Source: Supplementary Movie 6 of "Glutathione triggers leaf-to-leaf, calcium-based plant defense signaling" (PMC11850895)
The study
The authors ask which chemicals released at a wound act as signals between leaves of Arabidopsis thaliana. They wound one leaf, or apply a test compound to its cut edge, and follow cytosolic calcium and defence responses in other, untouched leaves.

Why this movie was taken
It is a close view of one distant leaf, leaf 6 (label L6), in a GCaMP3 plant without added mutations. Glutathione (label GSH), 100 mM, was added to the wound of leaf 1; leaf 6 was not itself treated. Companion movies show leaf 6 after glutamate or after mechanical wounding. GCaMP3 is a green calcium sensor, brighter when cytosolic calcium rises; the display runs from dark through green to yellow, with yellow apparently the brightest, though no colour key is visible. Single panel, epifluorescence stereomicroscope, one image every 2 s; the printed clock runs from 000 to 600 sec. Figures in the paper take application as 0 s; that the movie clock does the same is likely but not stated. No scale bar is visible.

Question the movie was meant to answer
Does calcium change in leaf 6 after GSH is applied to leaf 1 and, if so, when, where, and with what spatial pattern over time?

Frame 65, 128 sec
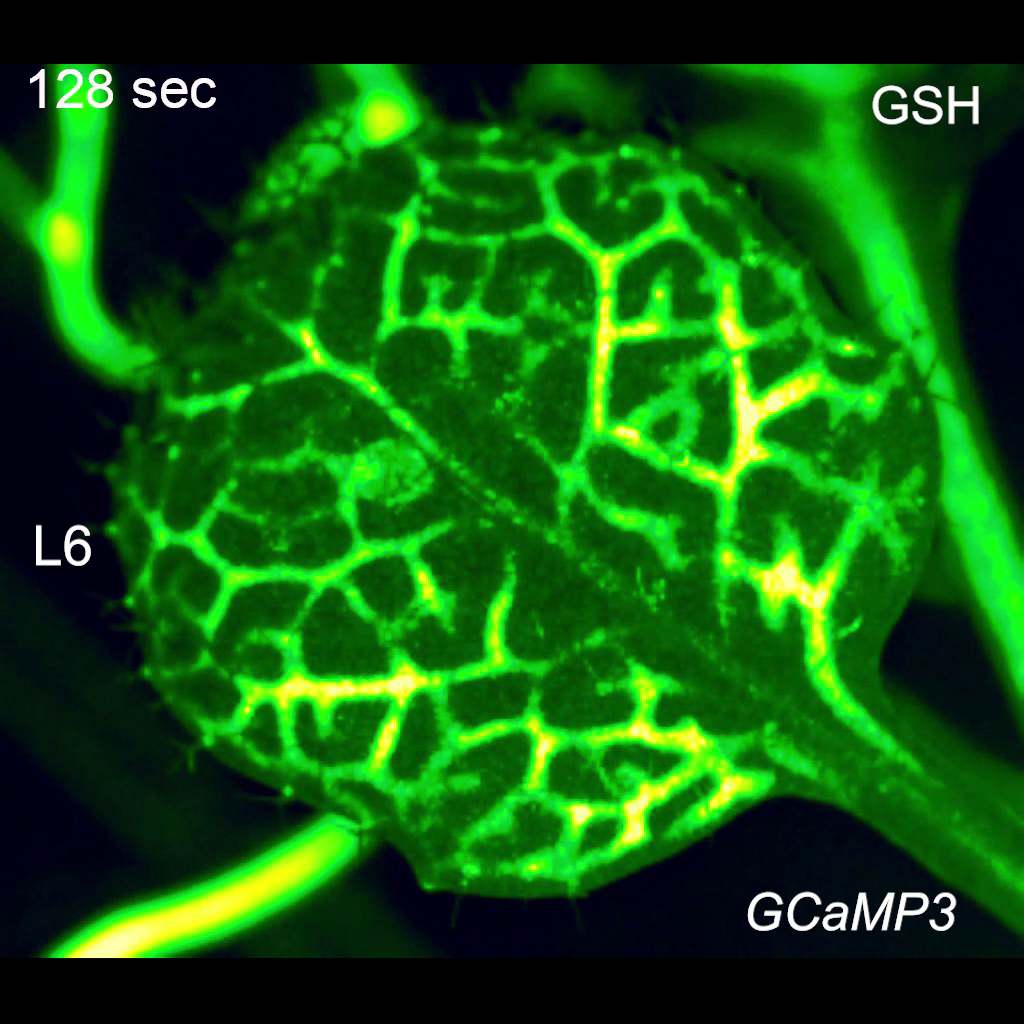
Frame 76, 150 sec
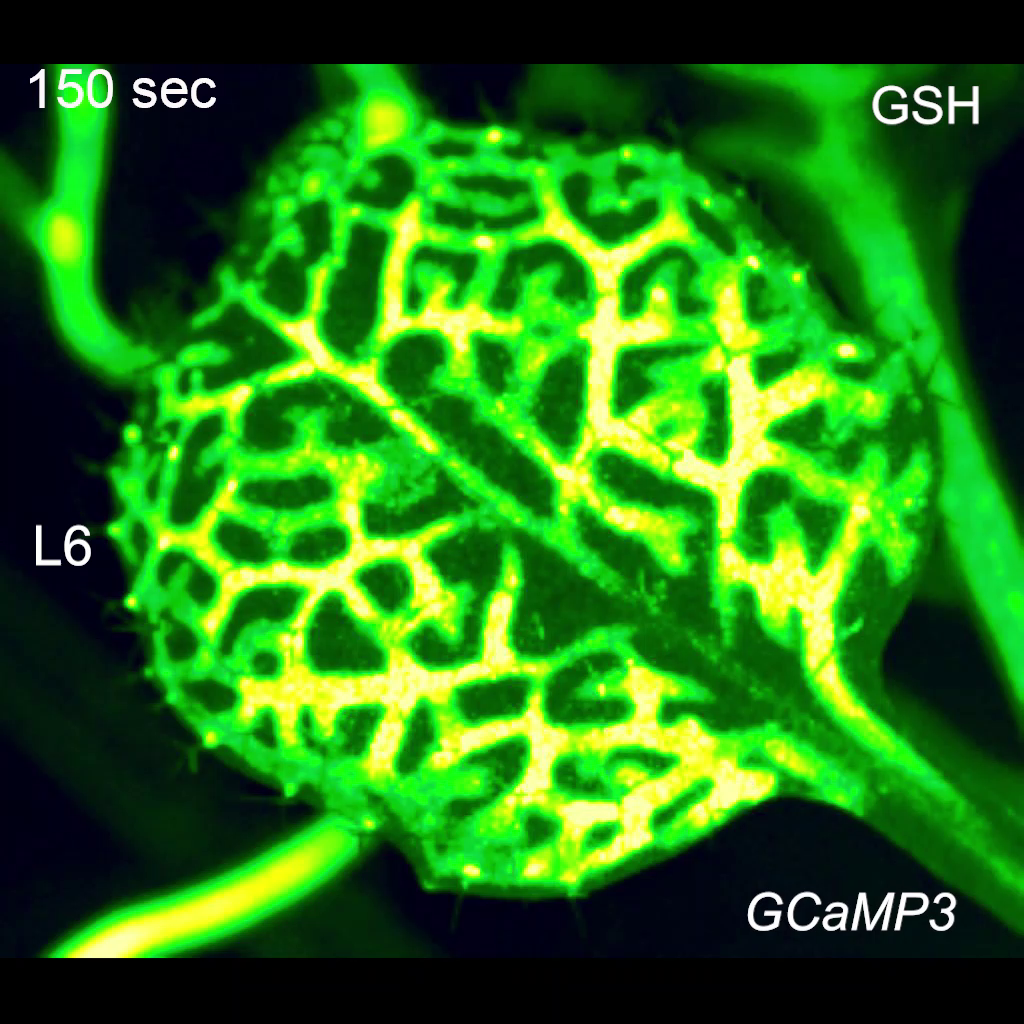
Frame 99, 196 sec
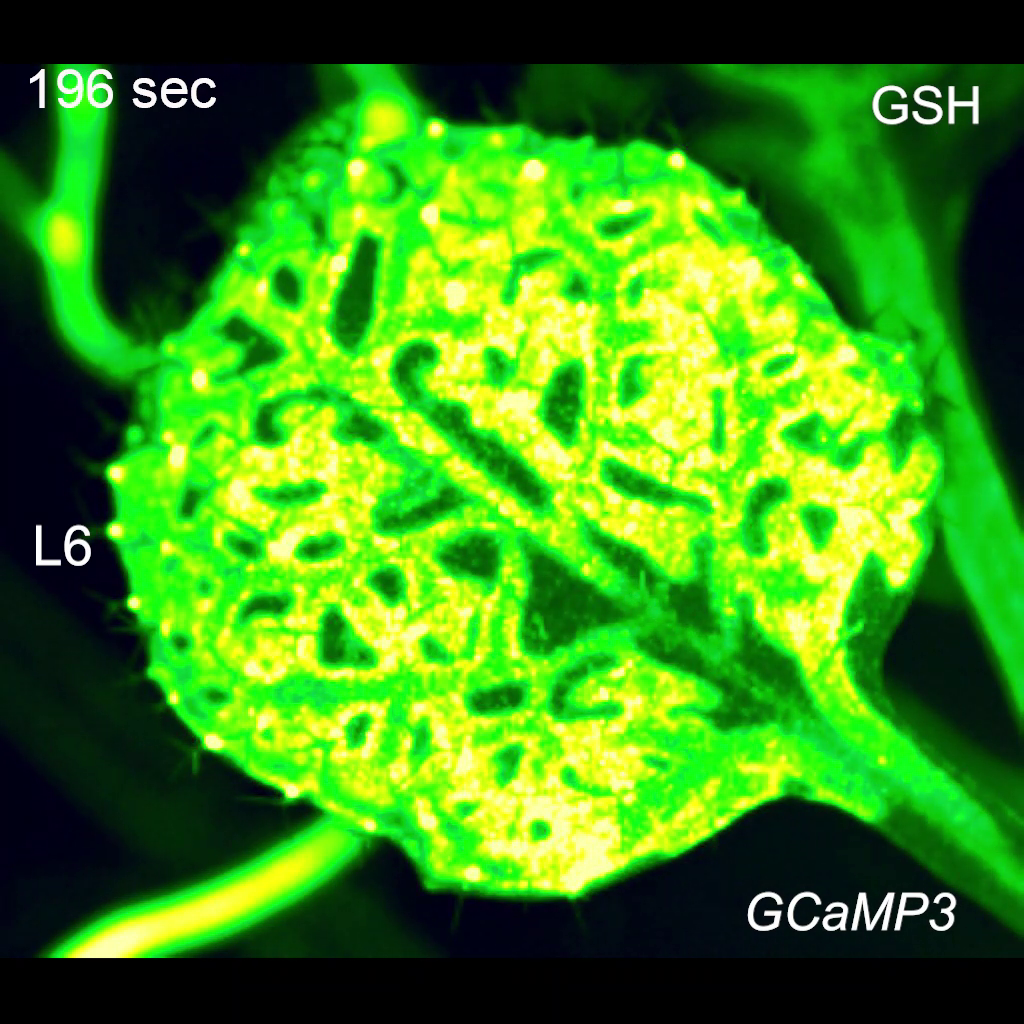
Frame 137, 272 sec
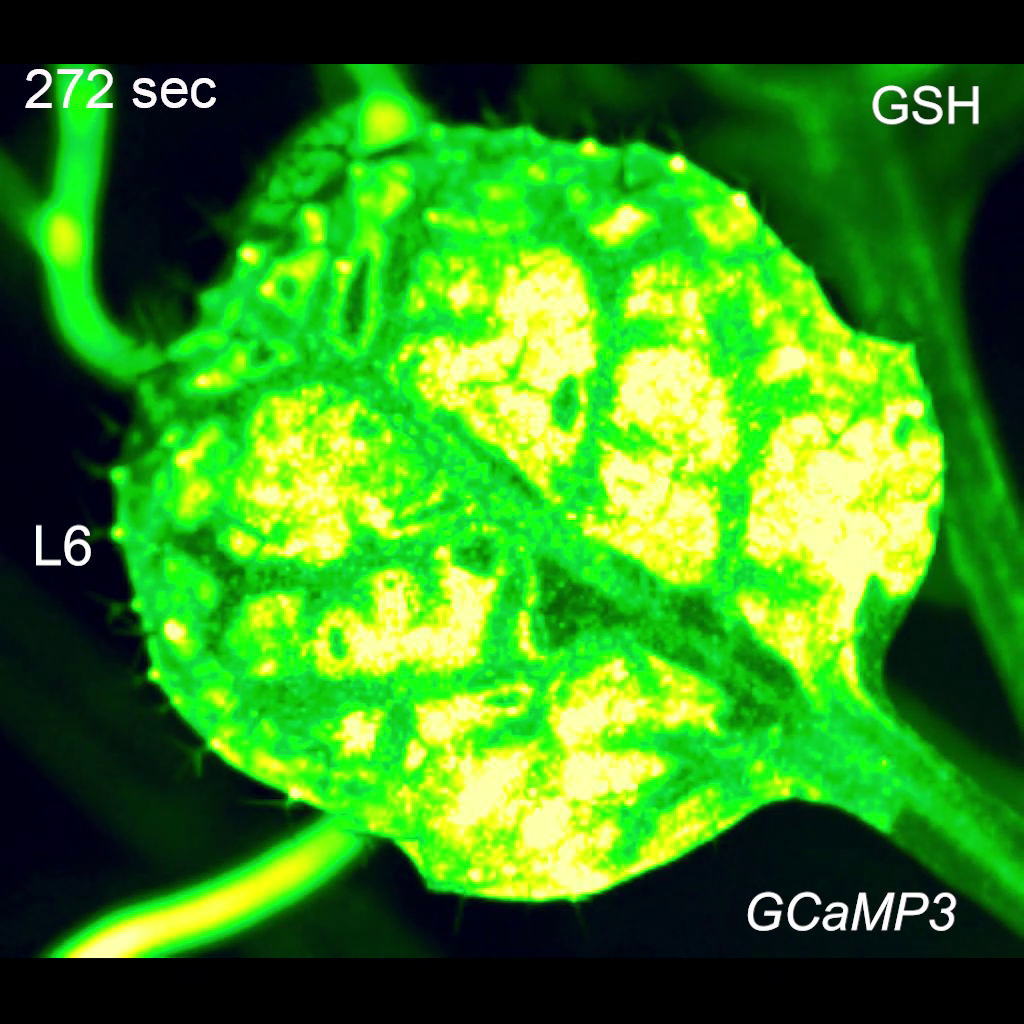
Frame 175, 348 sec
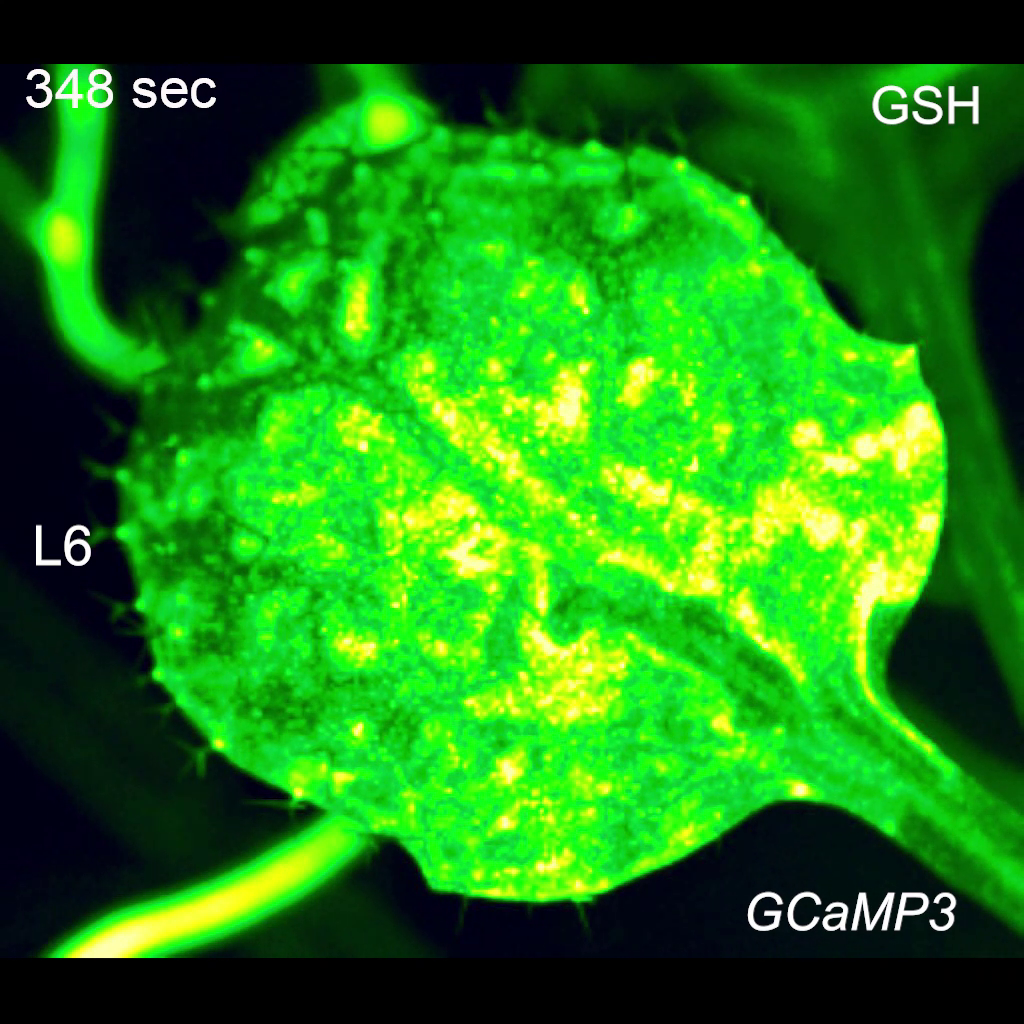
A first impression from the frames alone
The network that recovers is coarser than the network that was activated. Seen: at 150 s nearly all vein orders, including connecting veins and blind endings, are bright. At 240-290 s the dim recovered network is much coarser: mainly midrib and larger side veins, enclosing bright islands that each span several former areoles and the minor veins between them. The notes describe a simple reversal of veins and mesophyll, but many minor veins do not reverse visibly. Inference: fresh xylem sap may wash ligand from larger veins while minor veins and endings retain it; vein orders may also differ in channels or pumps. A strong alternative is that glow from overlying active mesophyll hides recovery in thin veins.

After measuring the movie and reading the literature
One leaf's calcium fades first along main veins
In one untouched leaf of a glutathione-treated Arabidopsis plant, calcium rose in large and small veins at about the same time but fell sooner and more visibly along the larger ones; this was not seen in any of five other movies opened, including a second glutathione plant, and its cause is untested.

The tests that would settle the cause could not be run: cell-type sensors, raw data, altered transpiration and replicate close-ups are not available, and the pattern repeated in none of five other movies opened. What follows concerns one leaf.

Leaf 6 responded to glutathione on leaf 1 by lighting a fine meshwork of veins, then the tissue between. The first reader saw a coarser dark network follow, and the pixels agree. After inverting the display colours, correcting drift and mapping onset and half-fall, the activated network enclosed 49 islands and the early-recovering one 12. The same procedure gave 28 and 29 for the glutamate leaf and 22 and 20 for the wounded leaf, so it can detect fine recovery.

Recovery followed vein hierarchy in this leaf. Blind segments formed troughs in 37% of 27 cases against 76% of 100 internal segments. By a rough centrality measure, all ranks started within 2 s, but median half-fall was 278 s in the lowest quartile and 208 s in the highest. Pixel-level correlations were weak.

Several measurements narrow the claim. By 290 s, 76% of the activated skeleton was at least a faint trough, near the maxima for glutamate and wounding (82%, 83%). Fine veins therefore reverse late and shallowly; they do not fail to reverse. At one fixed threshold wounding (72%) was close to glutathione (66%).

Veins without a clear trough pause while the others collapse, then reach a maximum near 240 s; 42% of their pixels are two-peaked against 12%. Their surroundings are brighter and later too. I infer a short vein phase covered by a long mesophyll phase, partly by glow that widefield cannot separate. Against this, 58% of those pixels are not two-peaked, their first peak is later, and many two-peaked pixels in the wounded leaf still show troughs.

Clearance by fresh sap would favour early recovery of large veins. In Movie 3, also glutathione and leaf 6, the midrib stayed high longest, and another leaf showed rings in single areoles. Leaf-to-leaf variation is therefore a serious rival, and no statement about glutathione as a class is justified.

The passages read in the paper discuss direction of spread. Supplementary Fig. 12 pictures the coarse stage without comment; Fig. 2g has a shoulder but Fig. 2c one broad hump. Fig. 4 was not opened. Bellandi et al. (PMC9586480, passages only) explain calcium waves by amino-acid transport; those passages do not mention recovery by vein order. Four searches found no such report. This is a real but modest single-leaf observation.

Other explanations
1. Fresh sap clears ligand from larger veins first, fine veins retain it (about 15%). Untested: flow was not measured or changed. For: equal onset but earlier half-fall in central veins; blind ends retain most. Against: in Movie 3 leaf 6 the midrib half-falls at 434 to >600 s against 264-376 s in four lamina spots, and another leaf of that plant shows single-areole rings. Caveat: the midrib in Movie 3 also peaked later.

2. Different channels or pumps by vein order (about 10%). Untested. For: order dependence in this leaf. Against: absent in the one Glu and one wounding leaf measured; no cell-type data.

3. Leaf, dose or strength variation unrelated to GSH as such (about 20%). For: Movie 3 does not repeat it; one leaf per close-up. Against: nothing decisive.

4. Display, drift, focus or lamp artefact (about 5%). For: display compresses differences in yellow and makes weak troughs hard to see. Against: small drift, steady root, little clipping, all thresholds same direction.

5. Later recovery merely follows later activation (about 5%). For: onset-recovery rank correlation 0.37 along the skeleton and blind segments start later (120 against 112 s). Against: onset flat across centrality quartiles while half-fall differs by about 70 s.

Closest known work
PMC11850895, the source paper (opened: passages, Fig. 2, Supplementary Fig. 12): pictures the coarse later stage without describing it. What is left as new is the measurement of coarser recovery in this one leaf.

PMC9586480, Bellandi et al. 2022 (opened, keyword passages only): nearest outside paper. Same: calcium waves carried by diffusing and bulk-flowing amino acids, GLR3.3-dependent. Differs: no recovery by vein order in the passages read; the rest was not read.

Search openings only, not opened: PMC10828190 (glutathione in xylem triggers electrical signals), PMC12054841 (hydromechanical model with elicitor mass flow), PMC5601289 (xylem mass flow and variation potentials).

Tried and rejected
A ridge skeleton from raw intensity (drawn) took in background and was dropped. A skeleton from the clipped onset map followed areole rims and was replaced in a check. Lamp or drift artefact: not supported. Late onset as sole cause of late recovery: not supported. Coarse-first recovery as general to GSH: not supported, Movie 3 goes the other way. Not done: optical blur model, network measurement of Movies 2, 3 and 5, opening of Fig. 4.

